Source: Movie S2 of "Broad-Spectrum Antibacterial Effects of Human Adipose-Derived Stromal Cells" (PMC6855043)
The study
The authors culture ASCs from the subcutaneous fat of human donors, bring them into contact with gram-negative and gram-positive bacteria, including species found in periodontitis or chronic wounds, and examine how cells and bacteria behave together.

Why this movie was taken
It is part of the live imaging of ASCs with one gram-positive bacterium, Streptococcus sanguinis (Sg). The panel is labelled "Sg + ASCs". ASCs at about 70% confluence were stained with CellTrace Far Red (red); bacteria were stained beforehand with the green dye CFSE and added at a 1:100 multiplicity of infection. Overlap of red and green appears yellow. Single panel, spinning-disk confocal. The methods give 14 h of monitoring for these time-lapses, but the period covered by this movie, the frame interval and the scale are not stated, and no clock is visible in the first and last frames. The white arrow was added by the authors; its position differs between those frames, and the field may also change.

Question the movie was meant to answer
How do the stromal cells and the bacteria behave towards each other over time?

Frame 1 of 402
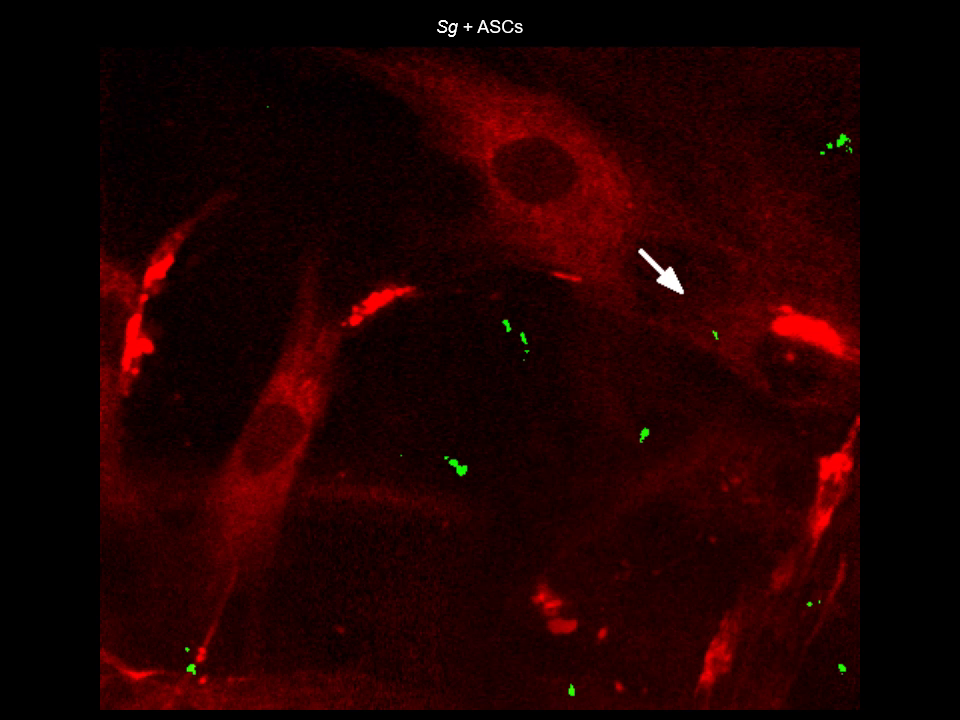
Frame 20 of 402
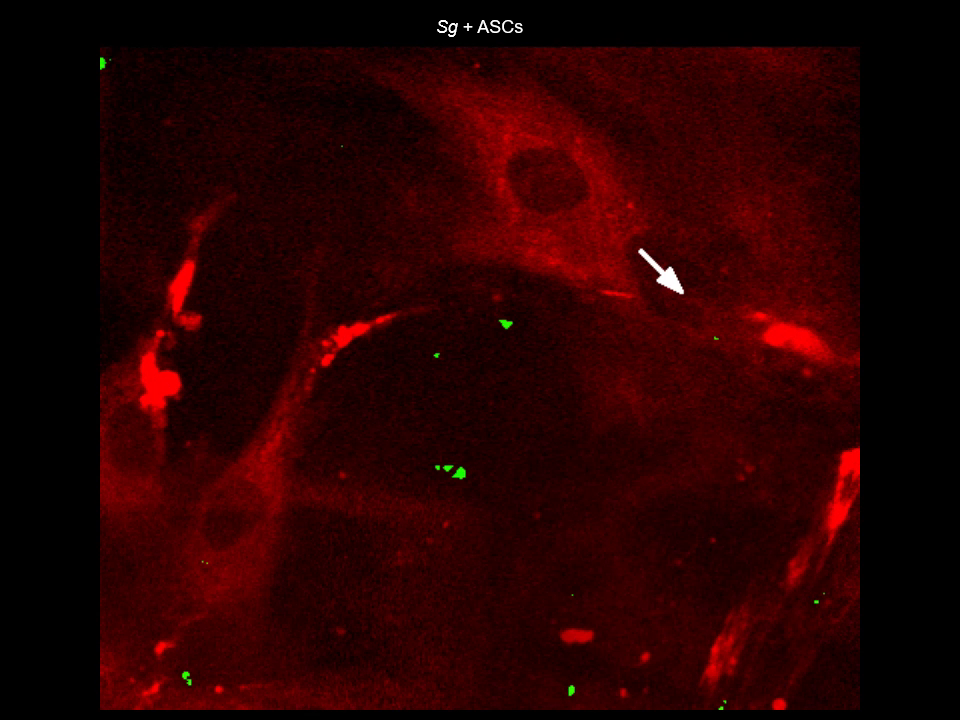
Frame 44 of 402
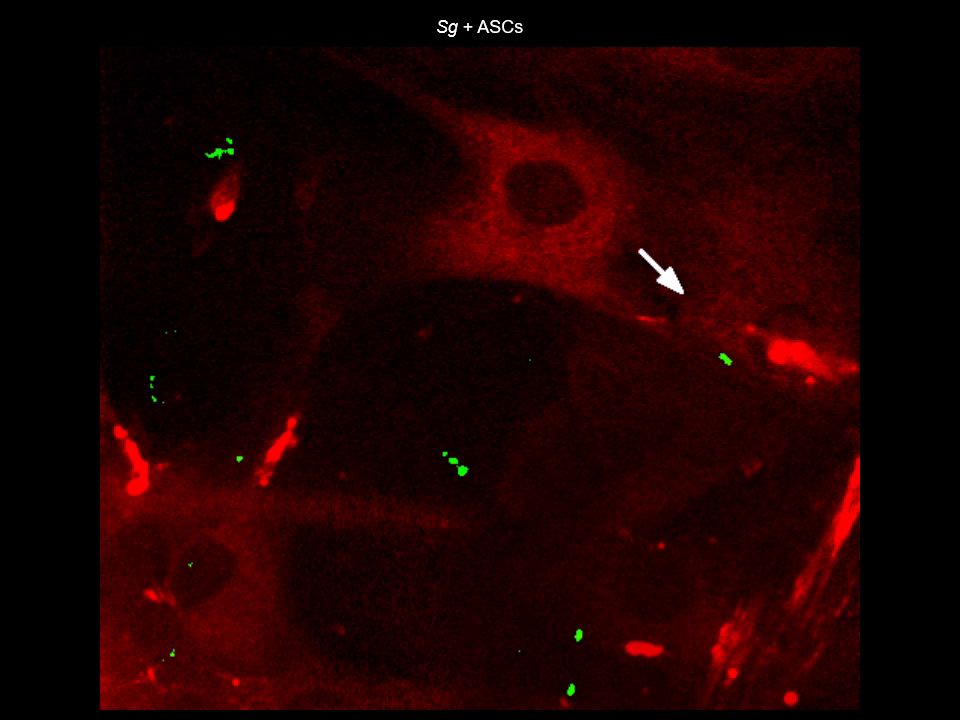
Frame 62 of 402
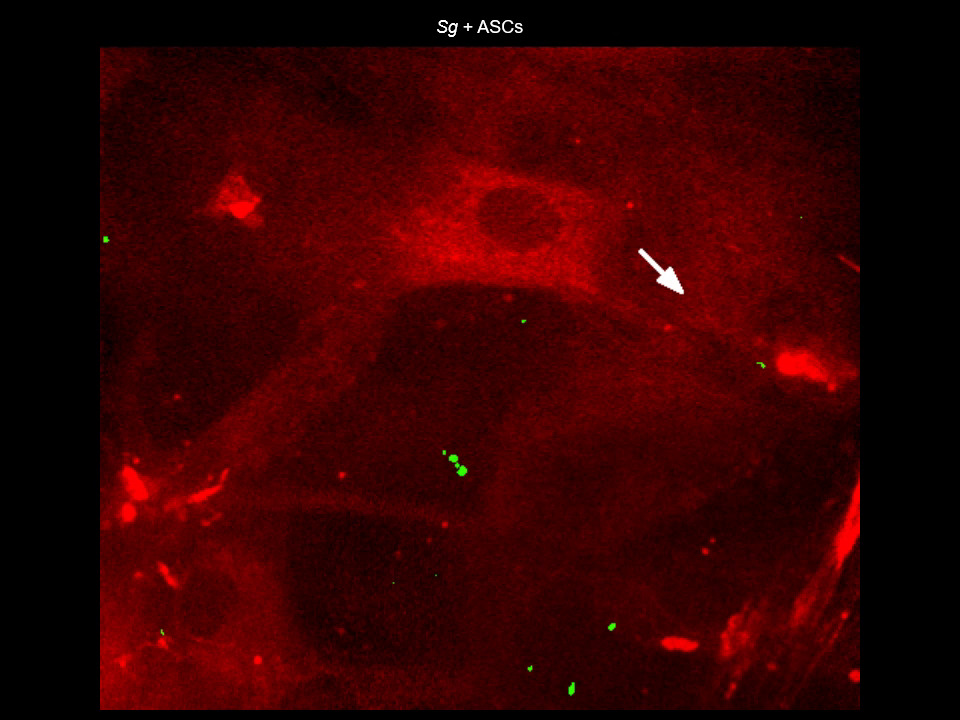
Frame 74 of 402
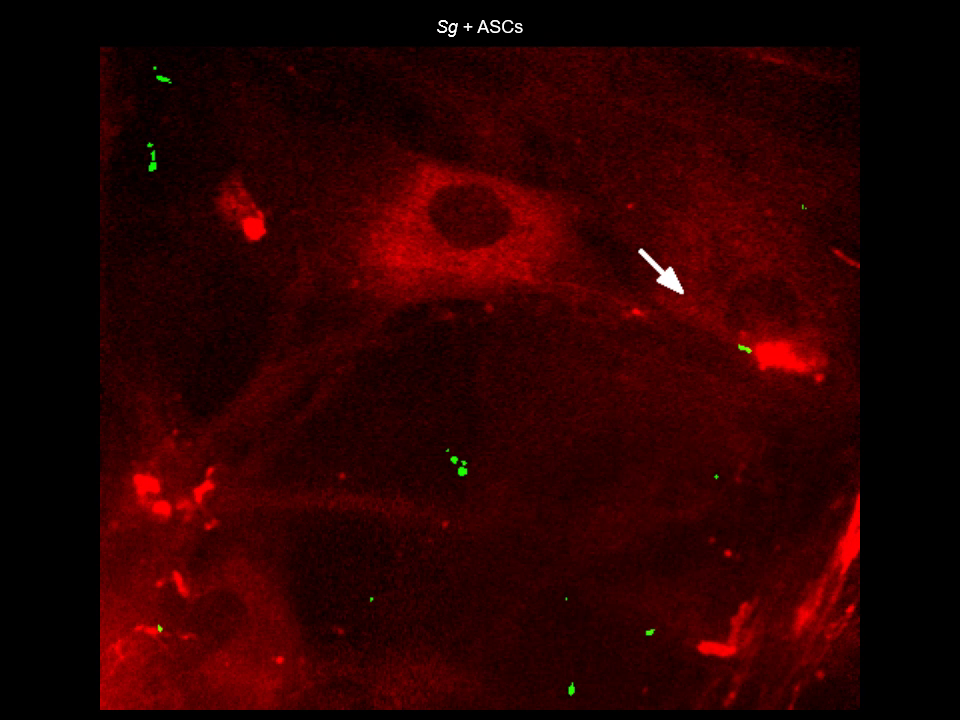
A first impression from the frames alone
The streptococcus is carried backward along a thin cell margin to the mass, then reverses and leaves with it. Seen: from about frame 20 to 68 the streptococcus shifts toward the CellTrace-rich mass, whose centre moves much less, and the gap between them shrinks to less than half. From 68 to 74 both move the opposite way and stay together. A small CellTrace-bright dash on the same margin also moves toward the mass until about frame 62, then turns back. This shared course suggests that the bacterium was already riding on a cell before the pseudopod-like step. Known: retrograde cortical flow and retracting protrusions can carry surface-bound particles toward the cell body. Inference: capture may have two stages, surface transport along a thin margin followed by handover to a vesicle-rich region. Rebound of a retracting tail that happens to hold both objects is the main alternative.

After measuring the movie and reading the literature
Streptococcus moves back, then forward, with one cell
In one movie, one streptococcus at the margin of a human fat-derived stromal cell first stayed almost still, then moved backward about as far as the rear of a bright cell structure did, and then travelled forward with it; how it was held or moved is untested.

What cannot be settled comes first. Whether the bacterium is attached, which cell carries it, and what force moves it need a z-stack, a membrane marker and inhibitors, which this file lacks. One test that could be run, step-by-step agreement during the backward phase, came out against simple co-motion (r=0.03, five steps). Everything below concerns one bacterium in one event.

The first reader says the streptococcus is carried backward to a nearly static mass, then reverses with it, sharing the course of a bright dash. The main motion is real. The file holds 66 exposures and a static cluster rules out stage drift. From frame 22 to 70 the bacterium shifts about 52 px, the mass centre about 25, and the gap falls from 77 to 32 px. Both reverse at frame 76 and remain together.

The shared course does not hold. From frame 3 to 40 the dash advances 75 px, the bacterium 9, while the mass moves 17 px the other way. The reader's own refutation test is met for that period. The mass also deforms: its front vesicle approaches the bacterium early. From frame 40 to 70 the bacterium moves 44 px and the trailing vesicle 39, and their distance stays within 74-87 px to frame 94. The high correlation for frames 40-94 (r=0.93, nine steps, window chosen afterwards) comes largely from the shared reversal and forward phase (r=0.99, four steps).

Profiles beside the bacterium show it inside the cell edge at first and at or just outside it by frame 34. Edge withdrawal is clean at one of three stations, mostly flat at another and unreadable at the third. The bacterium also gains on the front vesicle, 42 to 22 px.

I favour bulk recoil and re-extension of the cell, moving a bacterium met by its withdrawing margin, but only at about 0.5. Cortical-flow transport and a bacterium on the substrate or an unseen fibre each remain at about 0.2.

Of ten persistent green tracks only the arrowed one shows this course; the two others carried far begin too late to test it. Movie S1 shows one co-travelling spot but cannot test the reversal.

The paper describes capture, extensions, LAMP-1 overlap and pseudopod formation, not this trajectory. Inward movement of bacteria with retracting filopodia is known, as is flow-driven virus and bead transport. What is left is a single modest example.

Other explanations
(1) Surface transport by retrograde cortical flow with handover, about 0.2. For: gains on mass centre and front vesicle; backward steps do not match the trailing vesicle. Against: still while the dash moved 75 px; distance to the trailing vesicle nearly constant; reversal in the same exposure as the mass. Speed cannot settle it: with Movie S1's cadence and a 15-20 um nucleus, both assumed, it is about 0.2-0.3 um/min against about 2-3 um/min published.
(2) Bacterium on the substrate, beneath the cell, or on an unlabelled fibre beyond the edge, pushed or tugged, about 0.2. For: at or outside the visible edge during frames 34-70. Against: later stays with the mass, tracked to frame 397.
(3) Identity or focus artefact, about 0.1. For: area falls to 4 px at frame 16; no z. Against: continuous path, only candidate nearby, static cluster unmoved.

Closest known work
Nearest, PMC5398735 (opened at passages): states as prior knowledge that Shigella is captured by filopodia that retract and bring it close to the cell body. Same: inward movement with a retracting protrusion. Differs: filopodia, epithelial cells, gram-negative.
LEFT AS NEW: one example of a gram-positive streptococcus at a stromal-cell margin moving backward and then forward; the mechanism is not new and not shown.
PMC2518865 (opened at passages): HPV-16 carried along protrusions by retrograde flow, 2.2 um/min, then entry at the cell body; closest to the first reader's two-stage idea. Differs: virus, flow measured.
PMC5299216 (opened at passages): bead carried rearward on 3T3 lamellipodia, 46.6 nm/s. Differs: inert bead.
PMC6855043 (source, opened): capture by ASCs without trajectories.
Not opened, abstracts only: PMC6032007, PMC6427835.

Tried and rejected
Stage drift: rejected by a static cluster. Mass centroid as sole reference: brightness-dependent, so two vesicles were added. Automatic vesicle tracking failed after frame 10. Nucleus tracking failed after frame 64. Dash and bacterium as a rigid pair: rejected. Stepwise co-motion in the backward phase: not supported. Edge withdrawal along the whole margin: not supported, clean at one of three stations. My earlier argument that two bacteria passing the mass oppose rearward flow is dropped: they start later, in a forward-moving phase, perhaps on another cell. Searches for gram-positive bacteria carried at a cell edge gave no direct match; limited search.

